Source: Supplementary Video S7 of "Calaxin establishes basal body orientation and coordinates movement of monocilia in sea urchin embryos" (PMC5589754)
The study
The authors study how motile monocilia (one cilium per cell) on embryos of the sea urchin Hemicentrotus pulcherrimus move. They test the role of calaxin, a calcium sensor protein associated with outer arm dynein, by injecting a morpholino to reduce it, and film swimming and ciliary beating.

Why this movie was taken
It is the normal embryo, 24 h after fertilization, for comparison with a calaxin morpholino embryo filmed in the same way (not shown here). The embryo was held between slide and coverslip and filmed by phase contrast with a high-speed camera (200 frames per second; about 5 ms per frame if none were dropped). It plays at 0.15X speed. The image was inverted and its background subtracted to increase the contrast of the cilia; there is no fluorescent marker. For analysis the authors chose embryos with the anterior-posterior axis parallel to the coverslip and cilia from lateral regions; which end is anterior is not marked here. Single panel, no printed clock or scale bar.

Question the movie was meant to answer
How do individual cilia on a normal embryo beat, in what direction, and how do the movements of neighbouring cilia compare?

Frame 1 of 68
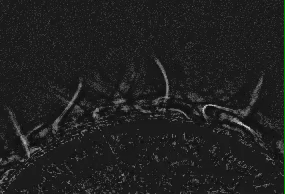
The outer layer of this embryo is a ciliated epithelium in which each cell carries one motile cilium, and together these cilia drive the embryo through seawater. Inside each cilium, dynein arms slide the doublet microtubules of the axoneme, and switching dynein activity between its two sides turns that sliding into travelling bends. A typical beat pairs a fairly straight effective stroke, which pushes water, with a recovery stroke in which a bend forms near the base and moves outward, keeping the shaft close to the surface where drag costs less. Outer arm dynein supplies much of the power, and calaxin is thought to tune it to calcium. This normal embryo sets the reference for the calaxin knockdown.

The cilia are caught at different points of the beat. Several stand well out from the embryo's curved edge, straight or gently curved and leaning different ways, while one is sharply hooked just above its base with its shaft lying along the surface, a shape that suits recovery. Neighbours therefore do not share one phase, though a single frame cannot separate a travelling wave from independent beating, nor show the beat direction. Fainter, blurred cilia probably lie outside the focal plane.

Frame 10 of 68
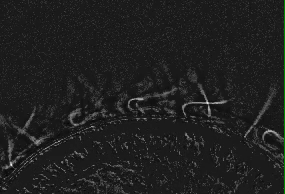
The beat now shows its direction: neighbouring cilia share one stroke direction but differ in phase. The cilium hooked earlier was indeed in recovery. Its bend moved away from the base along the shaft, drawing the tip back low over the cell surface until the cilium lay folded upstream. It has now risen nearly straight into its effective stroke.

Its upstream neighbour runs ahead. It rose from the surface, swept through upright in about 25 ms (if no frames were dropped) and has just bent sharply near its base, with its shaft flattened downstream. The next cilium upstream, upright at the start, swept down and hooked 20-25 ms before that. These three cells thus take their strokes in turn, passing downstream in steps of about 25 ms, and all drive water the same way. The order breaks at the next cell downstream, a straight cilium already late in its stroke.

The basal hook probably marks dynein activity switching to the opposite side of the axoneme. A shared direction probably reflects basal bodies aligned across the epithelium.

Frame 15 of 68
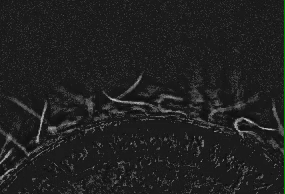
The two neighbours keep their offset: the cilium that was starting its effective stroke has finished it, while its upstream neighbour has spent the same interval in recovery. The first swung through upright and over downstream as a nearly straight shaft in about 20 ms, then bent just above its base. In the first frame its hook had moved slightly farther along than this, so one beat takes roughly 75-80 ms, near 13 per second if no frames were dropped.

In the neighbour, the bend travelled outward, laying the proximal shaft upstream along the epithelium while the distal part still trails downstream. Recovery is therefore the longer phase, which fits a bend propagating by sequential doublet sliding. The neighbour reached its basal hook about 25 ms earlier, a lag of about a third of a beat.

Farther downstream, another cilium hooked before the first one did. Both flanking cilia thus led the middle one, so phase does not advance steadily here, although the stroke direction stays shared.

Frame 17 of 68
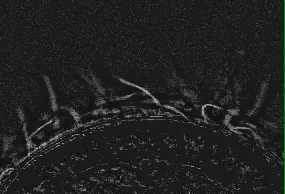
Both halves of the beat are now visible side by side in different cells, and the shared stroke direction extends to another stretch of the epithelium. Farther upstream, a nearly straight cilium swung down toward its downstream side by about 40 degrees in roughly 10 ms, ending almost parallel to the surface. The cilium just upstream of it meanwhile rose from leaning upstream to a more upright position, so it is earlier in the effective stroke. Pivoting close to the base with a stiff shaft sweeps the most water.

The first cilium has tightened its basal hook and is beginning recovery. Its downstream neighbour, still ahead, has carried its bend outward, laying more proximal shaft upstream along the surface while the distal part trails. Bending that spreads from the base probably reflects dynein-driven sliding switching progressively along the axoneme.

Phase offsets still differ between pairs. Nearby flow may couple these cilia, but this interval cannot test that.

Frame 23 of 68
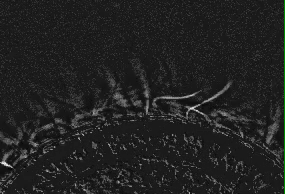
The cilia keep a fairly steady rhythm but not a common phase. The upstream neighbour of the first cilium rose from leaning upstream, passed upright and finished well downstream in about 25 ms, then bent sharply just above its base. It last made that hook about 70 ms ago, so it beats near 14 per second if no frames were dropped, slightly faster than the first cilium. Recovery therefore fills the remaining 45 ms or so.

The next cilium upstream runs only 5-10 ms ahead, against about 25 ms one beat ago, so these two cells have closed most of their gap. It swept through upright first, and its bend has already moved outward, folding the base-side shaft upstream while the tip trails downstream. The first cilium is still in recovery, lying upstream, while a cilium farther downstream has swept through upright.

Small and large offsets thus sit side by side. Loose hydrodynamic coupling between similar beat generators is plausible, but a slower and a faster beat could also bring two neighbours together by chance.

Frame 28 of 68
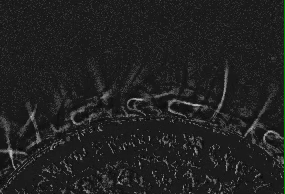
Effective stroke and recovery are proceeding in adjacent cells at once, and small lags link some neighbours while large ones separate others. The first cilium rose from lying upstream and swung just past upright, its shaft staying nearly straight. Its upstream neighbour meanwhile stayed low: its bend crept from just above the base to about a third of the way outward, turning the cilium into a hairpin with its tip drawn back upstream. The steady progress of a tight bend fits dynein-driven sliding switching sequentially along the axoneme. The folded shape keeps the returning cilium low, probably reducing backflow.

The first cilium's downstream neighbour swept through upright about 5 ms ahead of it, against some 15 ms a beat ago, and the next one beyond is already hooked. Along these three cells, phase leads increasingly downstream. The cilia upstream also lead the first, so any phase wave is local or broken. Those farther upstream sweep the same way, supporting a shared stroke direction.

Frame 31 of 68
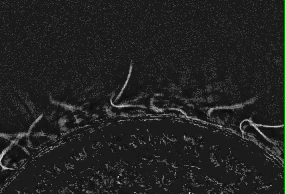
The first cilium has finished its effective stroke and switched into recovery, while its upstream neighbour is nearly through recovery. The first swung from just past upright to low over the epithelium, then bent sharply above its base, all in about 15 ms if no frames were dropped. Its downstream neighbour hooked about 5 ms sooner, so that small lag survives the reversal.

In the upstream neighbour, the bend ran outward until only a short tip still curls over, leaving most of the shaft pressed upstream along the surface. Farther upstream, another cilium opened its hairpin and is now almost straight, leaning upstream. Running the bend off the tip probably resets the axoneme for the next power stroke.

The first cilium's previous basal hook was about 80 ms ago, and it now trails its upstream neighbour by about 40 ms, against 25 ms before. This drift, though coarsely timed, suggests similar oscillators that are only weakly coupled, if at all.

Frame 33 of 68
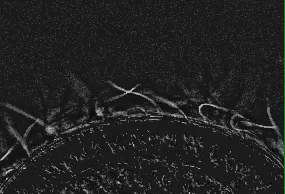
Along this stretch, cilia are switching from recovery to power in small groups rather than as one smooth wave. The upstream neighbour of the first cilium ran its remaining bend off the tip, straightened within about 5 ms, and then lifted off the surface, still leaning upstream. The next cilium upstream made the same change almost in parallel, so the small lag between these two has survived for most of a beat. Straightening before the swing probably lets basal dynein-driven sliding sweep the whole shaft as a stiff lever.

The first cilium and its downstream neighbour are together in recovery, their bends moving outward and folding them into hairpins, with the downstream one still ahead. Just beyond, another cilium is rising into its effective stroke, so near-synchronous pairs sit beside neighbours at quite different phases. Weak hydrodynamic coupling could hold such pairs together, but similar beat rates alone would also preserve the small lags over so short a time.

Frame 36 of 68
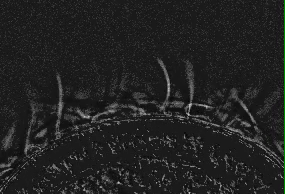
The paired upstream cilia are now in mid power stroke while the first cilium recovers beneath them. The first cilium's upstream neighbour and the next one upstream swung from a low upstream lean to nearly upright, about 60 degrees in 15 ms if no frames were dropped. Their earlier 5-10 ms lag is now under a frame. That could reflect flow coupling, but also chance drift or coarse timing.

Both shafts bow with their tips trailing upstream, so my "stiff lever" was too simple: viscous drag probably bends the outer shaft while dynein drives the base round.

Over the same time, the first cilium's bend ran outward and drew its tip upstream, its fold now reaching its upstream neighbour's base. Staying this low probably lets it return with little backflow.

Farther upstream, two more cilia swept past perpendicular to the surface, somewhat ahead of the pair, while a cilium between the groups folded into recovery. Synchrony thus remains patchy, under one shared stroke direction.

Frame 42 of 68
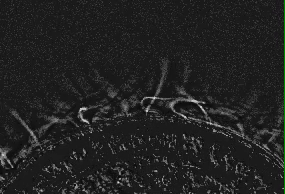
The pair of cilia upstream of the first cilium has switched together from power to recovery, and their near-synchrony survived the reversal. Both swung from near upright to low over the downstream cells in about 15 ms (if no frames were dropped), then bent near their bases within about a frame of each other. Their two bends have since run outward side by side at similar rates, each now a hairpin displaced well upstream of its base. Flow coupling could hold such a pair together, though two similar beats that happened to meet would also stay close this long.

The neighbour's last hook came about 80 ms ago, as long as the first cilium's latest beat. The first cilium itself, folded low for most of this time, is only now lifting off the surface.

Just upstream of the pair, another cilium swept through upright as theirs folded beneath it, so it keeps a phase of its own. Farther upstream, one hook has moved only slightly outward over about 15 ms, again showing recovery to be the slower phase.

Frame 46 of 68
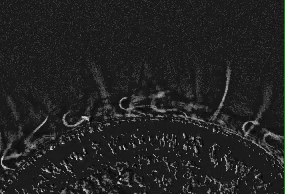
The first cilium has moved from recovery to mid power stroke while its upstream neighbour still recovers, so their large phase offset persists. The first rose from an upstream lean to about perpendicular in 20 ms (if no frames were dropped), its outer shaft bowing upstream, as drag would cause. It was last at mid-stroke about 90 ms ago, against about 80 ms for the beat before; either it is slowing or this reflects coarse timing. Below it, the neighbour's fold crept farther upstream along the epithelium.

Farther upstream, a hook that had barely moved ran outward, leaving a short curled tip and most of the visible shaft low. Bend travel is therefore uneven, not simply slow as I implied: it can linger near the base, then advance, perhaps once enough dyneins have switched sides.

Upstream of that cilium, another swung from perpendicular to low over the surface at roughly 20 degrees per frame. Its base-side shaft now lies upstream of its attachment, so recovery is probably starting below a still-sweeping tip.

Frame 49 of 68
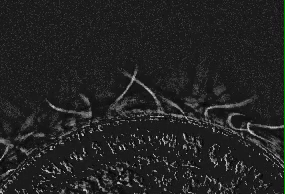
The first cilium has completed its power stroke and switched back into recovery just as the two cilia upstream of it leave recovery, so their offset persists. It swept from perpendicular to low over its downstream neighbours and bent sharply above its base in about 15 ms (if no frames were dropped). Its latest basal hooks are about 80 and then 90 ms apart. This strengthens the hint that it is slowing, and since this final part of the stroke took as long last time, the extra time probably lies in recovery and rising.

In the upstream pair, the farther cilium ran its bend off the tip, straightened and rose with its outer shaft bowed back, as drag would cause. The nearer neighbour did the same about a frame later and remains lower. They are still close, but a small lag has opened again.

Farther upstream, beyond the cell next to the pair, another cilium swept past upright. Downstream of the first, two hairpin bends moved outward at similar rates, a local group recovering nearly in step.

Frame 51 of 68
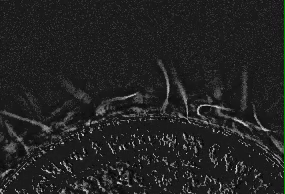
The first cilium and its upstream pair remain in opposite halves of the beat: the pair drives water while the first folds beneath that flow. Both upstream cilia rose by 35-40 degrees in 10 ms (if no frames were dropped) to near upright. The farther one stayed about one frame ahead, so their small lag held through the swing. Its base-side shaft already leans downstream while the outer part bows back, showing that the turn starts near the base; drag on the tip or base-first dynein sliding, or both, could produce this.

Meanwhile the first cilium's bend moved outward, turning its basal hook into a hairpin. Just downstream, an older hairpin appears to have run its bend off the tip, leaving a nearly straight, low shaft.

Farther upstream, another cilium swept from past upright to low and is probably starting its basal bend. Its stroke came shortly before the pair's, but this is not a wave passing from cell to cell: the cilium lying between them made its own power stroke about 50 ms before theirs and is out of that order.

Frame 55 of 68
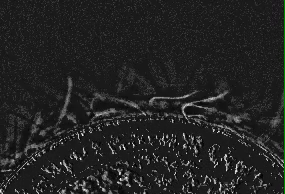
The upstream pair has now followed the first cilium into recovery, staying within about a frame of each other through the reversal. The farther cilium swept low and bent above its base, and the nearer hooked within about 5 ms of it, if no frames were dropped. The cell directly upstream of them is in quite another phase: its cilium lies straight and low, leaning upstream, ready for power, while the next one beyond it is hooked. Farther upstream still, a cilium is in its power stroke, having swung about 85 degrees in 20 ms from a low upstream lean to past perpendicular. Neighbouring cells thus alternate rather than form a steady sequence.

The nearer cilium's hook came about 80 ms after its last, whereas the first cilium's latest interval was about 90 ms. The first's lag behind it has grown from about 25 to 40 to 50 ms, so drift is likely, as expected from weakly coupled oscillators.

The first cilium's fold has crept upstream beneath the nearer cilium's stroke. Downstream, the cilium that had just straightened rose off the surface within 15 ms, supporting straightening as the prelude to power.

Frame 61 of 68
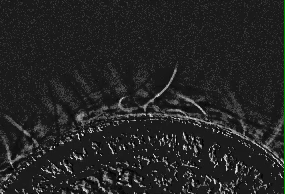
One cilium has made nearly a whole power stroke while its freshly hooked downstream neighbours moved their recovery bends outward, so cells side by side again work in opposite halves of the beat. The cilium just upstream of those two hooks, which are the pair I have been following, swung from a low upstream lean, through upright, to well downstream, about 100 degrees in 30 ms if no frames were dropped. Its base turned ahead of its tip, as basal dynein sliding against drag would produce.

The nearest hook meanwhile ran outward about half a cilium length at a fairly steady pace, leaving only a short curled tip passing under the upstream cilium's stroke. Bend travel is thus not always uneven, as I saw earlier; this steadiness suits progressive switching of dynein activity along the axoneme.

Farther downstream, the first cilium and the two beyond it stand at successively later stages, from a low upstream lean to near perpendicular. Phase leads increasingly downstream there, as it did a few beats ago, though snapshots of three cells cannot establish an embryo-wide wave.

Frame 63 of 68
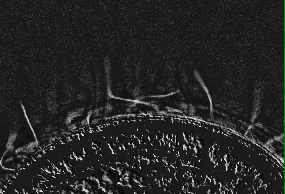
Two neighbouring cells are passing through opposite reversals almost together. The cilium with only a curled tip left, the farther of the pair, has run its bend off the end and straightened within about 10 ms (if no frames were dropped), so its whole shaft now points low and upstream, ready for power. Its upstream neighbour, which was sweeping well downstream, has flattened, and its base-side shaft now bulges upstream while the outer shaft still moves down. Recovery thus seems to begin at the base before the tip finishes, as expected if dynein activity switches sides there first.

Downstream, the first cilium and the two beyond it all advanced in power stroke and kept their order. The first rose about 35 degrees with its outer shaft trailing, the next reached roughly perpendicular, and the third swung lower. The newly straightened cilium now appears to extend this series upstream, though the nearer cilium of the pair, between it and the first, is still low and hard to see. Power strokes here start successively later going upstream, against the stroke direction, a local antiplectic-like sequence.

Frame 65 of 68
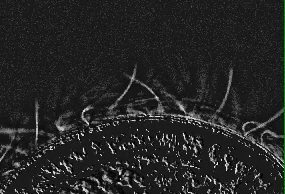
The downstream sequence has moved on a step with its order intact: its leading cilium has entered recovery while those upstream of it still drive water. The third cilium of that series, last seen low, has bent above its base. The second swept low, and the nearest, the first cilium, swung about 40 degrees through upright in 10 ms, if no frames were dropped. The newly straightened cilium rose with its outer shaft bowed back. The first cilium's less sharply focused upstream neighbour is rising almost with it, so the pair is again nearly in step and the antiplectic-like phase steps are uneven. In the early beats this neighbour took its stroke about 25 ms before the first; now it follows. The first has therefore slipped back by nearly half a beat, and the order along these cells is not fixed.

The sequence breaks at the next cell upstream, whose base-side bulge has become a hook folding upstream. This supports recovery starting at the base before the tip settles, probably as dynein activity switches sides there first.

Farther upstream, another cilium ran off its bend and straightened within about 5 ms, while its upstream neighbour continued its power stroke and two downstream neighbours carried recovery bends outward. Coordination remains local.

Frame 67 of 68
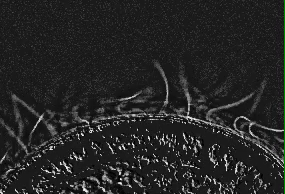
Recovery is now spreading upstream through the downstream sequence, one cell behind another. The first cilium swung farther downstream and then bent above its base, all within 10 ms and about 90 ms after its last hook, if no frames were dropped. Beyond it, at least two cilia were already folding into hairpins, though their overlapping shafts are hard to assign. Upstream, the recently straightened cilium and its less sharply focused partner each rose about 35 degrees and stand level to within a frame. Their near-synchrony has thus lasted several beats while the first cilium drifted past them. Both bow back toward their tips, as expected when drag resists a base driven by dynein. The antiplectic-like order from the first cilium to this pair survives the reversal.

It still does not extend past the hooked cell upstream. The cilium just above that cell swept low, finishing its power stroke. Much farther upstream, another newly straightened cilium rose about 40 degrees, while the cell between them carried its recovery bend outward. These normal cilia share one stroke direction while keeping patchy phase order, which fits aligned basal bodies and, at most, weak coupling through flow.

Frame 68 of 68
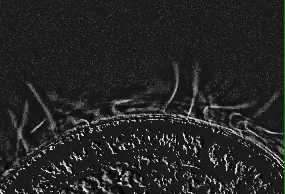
Several cells drive water together in the last interval while the cilia just downstream are still folding back. The recently straightened cilium and its partner each turned downstream through roughly 20 degrees in one frame (about 5 ms if none were dropped). Both now lean downstream near the base, while the recently straightened one's outer shaft still bows back. Its base-side shaft is, if anything, slightly farther round than its partner's, but the difference is under a frame, so the two pass upright together.

The next cilium downstream, the first one I followed, sharpened the bend above its base as its outer shaft continued down, from a raised slant to nearly parallel with the epithelium. This again shows recovery starting at the base before the tip completes its sweep, probably as dynein activity switches sides there first. The hairpins beyond it changed little.

Far upstream, other cilia rose in the same direction, one by about 15-20 degrees, while the cell between the groups kept its curled shaft low. To the end, then, these normal cilia share a stroke direction with only local phase order. What sets that direction, and whether flow couples neighbours, this movie alone cannot show.

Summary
Each cell of the normal embryo's ciliated epithelium beats one cilium, in which dynein slides the axonemal doublets and probably switches sides to alternate power and recovery. Over about 335 ms (68 frames, if none were dropped), the best-tracked cilium completed about four beats, 80 to 95 ms each; it and its near neighbours ranged from about 70 to 95 ms (roughly 11-14 beats per second). In power, the shaft pivoted near its base and swept from a low upstream lean, through upright, to low downstream in roughly 25-35 ms, its outer part often bowed back, probably by drag. A bend then formed just above the base and ran outward, folding the cilium into a hairpin that stayed low over the epithelium. Once the bend left the tip, the cilium straightened within about 5-10 ms and rose again. Recovery filled most of the remaining cycle. Every cilium I could follow swept the same way, while neighbours ranged from nearly synchronous to opposite halves of the beat, and some changed their order within four beats.

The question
The movie answers this partly. It shows the individual beat clearly: an asymmetric power stroke and low recovery, seen as the first cilium passes from recovery through power to a new hook (frames 23-31 and again 42-49). It also shows a shared stroke direction along the visible epithelium (frames 17, 28, 61-68). The ends are unmarked here; in the paper's other normal 24 h embryo, filmed with its anterior end marked (Video S4), a straight cilium sweeps from anterior toward posterior, so downstream here is probably posterior. Neighbours share direction but not one phase: a small-lag pair (18-68) sits beside a cilium roughly half a beat away (36-51). Ordered phase steps appear only locally and do not last. An embryo-wide wave cannot be judged from this short edge view, and calaxin's role needs the knockdown movie.

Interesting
First, neighbouring cells changed their order. At the start, three consecutive cilia took their strokes in turn going downstream, about 25 ms apart (frames 1-11). The two upstream ones then closed to within about 5 ms and stayed close for the remaining beats, while the first cilium's lag behind its upstream neighbour grew from about 24 to 32, 42 and 57 ms. By frames 61-68 the first cilium preceded the pair, and strokes started later going upstream. Confidence is high for the slip and moderate for the pair staying together.

Second, the first cilium slowed from about 80 to 95 ms per beat as it stayed within 5-10 ms of its downstream neighbour, which beat at about 90 ms. Small clusters of similar beat, slipping against each other, would explain both patterns. Weak flow coupling could hold such clusters: in Volvox cells held by pipettes, flow alone locks flagella that are close together and synchrony degrades as they are moved apart [PMC4113993]. Chance among similar oscillators remains possible over four beats, so confidence in the cause is low. Phase maps over many beats, with viscosity changed, would test it.

Third, the base began recovery before the tip finished its sweep (63-68), and one bend lingered near the base, then ran outward (36-46), while others travelled steadily. Dynein switching may start basally and advance unevenly. Confidence is moderate for the shapes, low for the mechanism. Curvature tracking, with calcium or outer-arm dynein altered, would test it.

